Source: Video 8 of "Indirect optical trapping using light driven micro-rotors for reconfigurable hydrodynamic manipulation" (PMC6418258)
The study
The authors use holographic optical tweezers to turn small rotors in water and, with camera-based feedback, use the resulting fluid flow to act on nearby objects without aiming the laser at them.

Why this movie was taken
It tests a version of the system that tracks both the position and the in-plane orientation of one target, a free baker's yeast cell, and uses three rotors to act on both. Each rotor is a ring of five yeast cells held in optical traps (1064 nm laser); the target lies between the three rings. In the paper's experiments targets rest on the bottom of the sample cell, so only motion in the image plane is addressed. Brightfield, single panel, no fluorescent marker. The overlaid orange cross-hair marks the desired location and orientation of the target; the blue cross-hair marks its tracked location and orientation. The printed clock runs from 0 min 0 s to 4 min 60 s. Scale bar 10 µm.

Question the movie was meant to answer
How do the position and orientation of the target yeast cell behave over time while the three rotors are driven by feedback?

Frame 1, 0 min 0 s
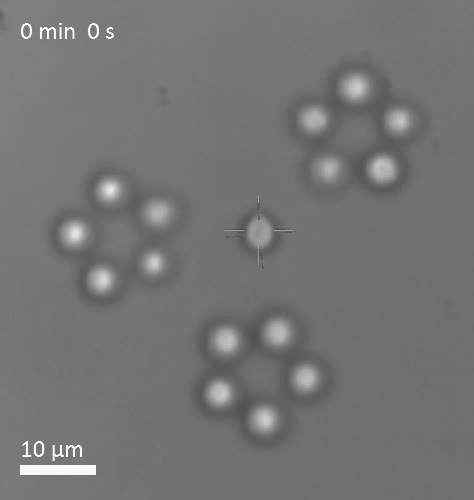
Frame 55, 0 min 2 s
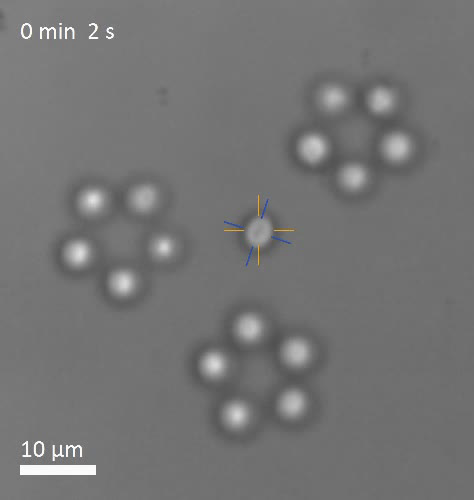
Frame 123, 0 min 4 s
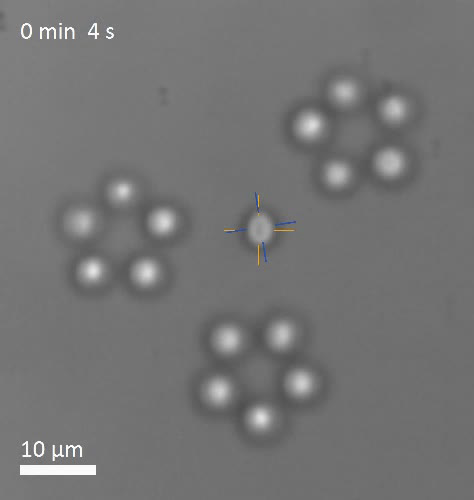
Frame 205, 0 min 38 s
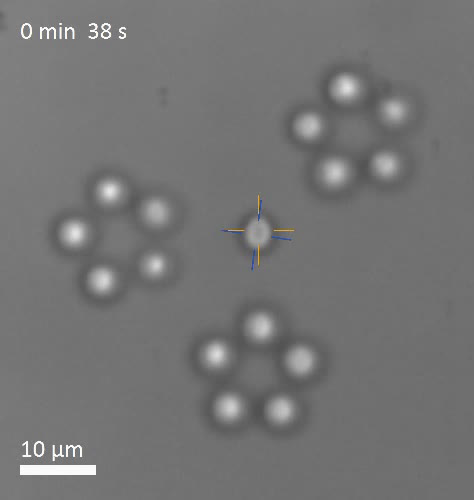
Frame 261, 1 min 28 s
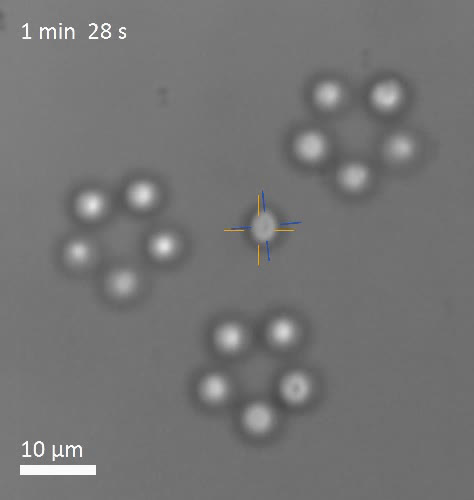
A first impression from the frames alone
Rotor speed ratio matches the ratio that would turn the target without pushing it, about 1 : 1 : 1.4. Frames show that, seen from the target, the rings sit left, below and diagonally up-right at nearly equal distances (about 18-19 µm). Their spacing is therefore about 90°, 135° and 135°, not symmetric. If each ring pushes the target along its own tangent, equal co-rotation would leave a residual push. Zero net push with same-sense rotation needs the upper-right ring to run √2 faster than the other two. In the clockwise correction the left and lower rings make about 0.7 turn each and the upper-right ring just over one, close to that ratio. At the end, left to upper-right is about 0.9 to 1.3 turns, again near 1.4, while the lagging lower ring leaves a leftward push that matches the target's move. This suggests the controller separates turning from pushing through ring geometry. The notes report the speeds but not this link.

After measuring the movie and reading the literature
Unequal rotor speeds cancel push while turning cell
When the three yeast rings are driven mainly to turn the target cell they run at about 1 : 1 : 1.4, the ratio that should cancel their sideways pushes; this follows from the paper's published feedback equation for this ring layout.

Three rings of trapped yeast stir water around a free yeast cell. To turn the cell without moving it, their sideways pushes must cancel. No flow was measured and the cell's steps do not follow the rings' net push, so what follows concerns commanded ring speeds only, in one movie.

The rings sit left, below and diagonally up-right of the cell (182°, 270°, 45°; about 18-19 µm away). Cancellation then needs the diagonal ring to run √2 times faster. I tracked all fifteen beads. In frames 55-123 the rings made 0.71, 0.71 and 1.06 turns clockwise. In 40 of 64 steps position error was small relative to angle error. All 40 were same-sense, and the diagonal ring was fastest in 36. Mean speeds were 17.2 : 17.0 : 24.5 degrees per step, a ratio of 1.43 (95% interval 1.34-1.54). A selection that uses no fitted gain gives 1.45 in 19 steps.

The ratio is not fixed. Eight counter-clockwise steps give 1.14 and the second section 1.31. The controller model predicts 1.23 and 1.35 there from the position errors present. In frames 573-657 the lower ring lags, so that window is not pure turning.

One artefact had to be removed first: the printed blue cross-hair leads the picture of the cell by five distinct frames, about 0.65 s. Once aligned, an idealised form of the published controller predicts all three speeds with R2 0.94, and each slow section from the other with 0.92 and 0.89. It beats a symmetric layout in 57 of 64 steps; giving the fast role to another ring drops R2 to about 0.84. Video 4, three rotors without orientation control, has 0 of 19 same-sense steps, against 56 of 64 here.

The claim that leftover push explains the target's final move fails: a larger leftward push in frames 533-573 went with slight motion the other way. The fitted speed cap is also about twice the paper's 'typical' limit, which I cannot explain.

The paper already holds the idea. It says orientation is controlled by a vortex centred near the target and discusses zero-flow points. Its supplement gives the geometry-based matrix, inversion and speed cap, and Fig. 4j shows the layout and same-sense spinning. The number 1:1:1.4 was not found but follows from the disclosed algorithm. This confirms that the machine's commands obey its equation; it is not a new phenomenon.

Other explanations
1) Equal co-rotation, 120°-symmetric controller: R2 0.906 (held-out 0.89, 0.80) against 0.940 (0.92, 0.89). It predicts a ratio of 1.04 in the 40 turn-dominated steps, observed 1.43, and fits better in only 7 of 64 steps. About 2%.

2) Another ring has the fast role: R2 0.843 (L) or 0.835 (B). Rejected.

3) U is simply faster for optical reasons. For: U is fastest in 53 of 76 steps. Against: L and B reach 22.9 and 26.2 deg/step at the 95th percentile (U 28.0), and the error-driven model follows U minus the mean of L and B with r 0.94. The clockwise/counter-clockwise difference is also largely predicted by position errors (1.51 and 1.23 predicted, 1.52 and 1.14 seen). About 3%.

4) Ring-phase dependence of the constellations: R2 0.948 with phase, 0.940 without, 0.936 with phase shifted by 36°. Suggestive, not shown.

5) Leftover leftward push moves the target at the end: agrees in frames 577-609 (push -114, cell -2.1 px) but a larger push in 533-573 (-147) went with +0.8 px. Not supported; Brownian motion and feedback confound it.

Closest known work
PMC6418258 (source, opened) is the nearest: same experiment, same control equation, and orientation controlled by a vortex centred near the target. What is left beyond it is only the measured ratio and the check that ring speeds obey the equation. PMC10336088 (asynchronous optically driven micro-rotors; opened by keyword, a check, no match for feedback, target, tracer or orientation control): rotor-rotor coupling, a different question. PMC8651730 (femtonewton force measurement commentary; opened by keyword, a check, no match for rotor, rotation or orientation): related hydrodynamic manipulation. PMC12462561 (model predictive control of thermoviscous flows; not opened, abstract opening only): model-selected laser-driven flows, no rotor rings seen there.

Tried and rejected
Same-time comparison of overlay error with ring speed: poor (R2 0.19-0.36), because the overlay leads the picture; corrected by 5 distinct frames. The apparent control delay is thus a display artefact. Image-segmented errors: R2 0.86, noisier than the overlay. The first rival layouts in a check were mislabelled and were replaced in a check. Cell displacement against ring speed over 1-12 steps: no push response at 1 step; at 8-12 steps x stays weak or negative and y turns strongly negative, the wrong sign for a push, attributed to feedback. Target counter-rotation against turn sum: only weak, inconsistent correlation (-0.15 to -0.44), so not independently shown. Clockwise/counter-clockwise asymmetry as new physics: largely predicted by the model. The sped-up middle of Video 8, the fast part of Video 4 and Video 7 were not used for speeds.

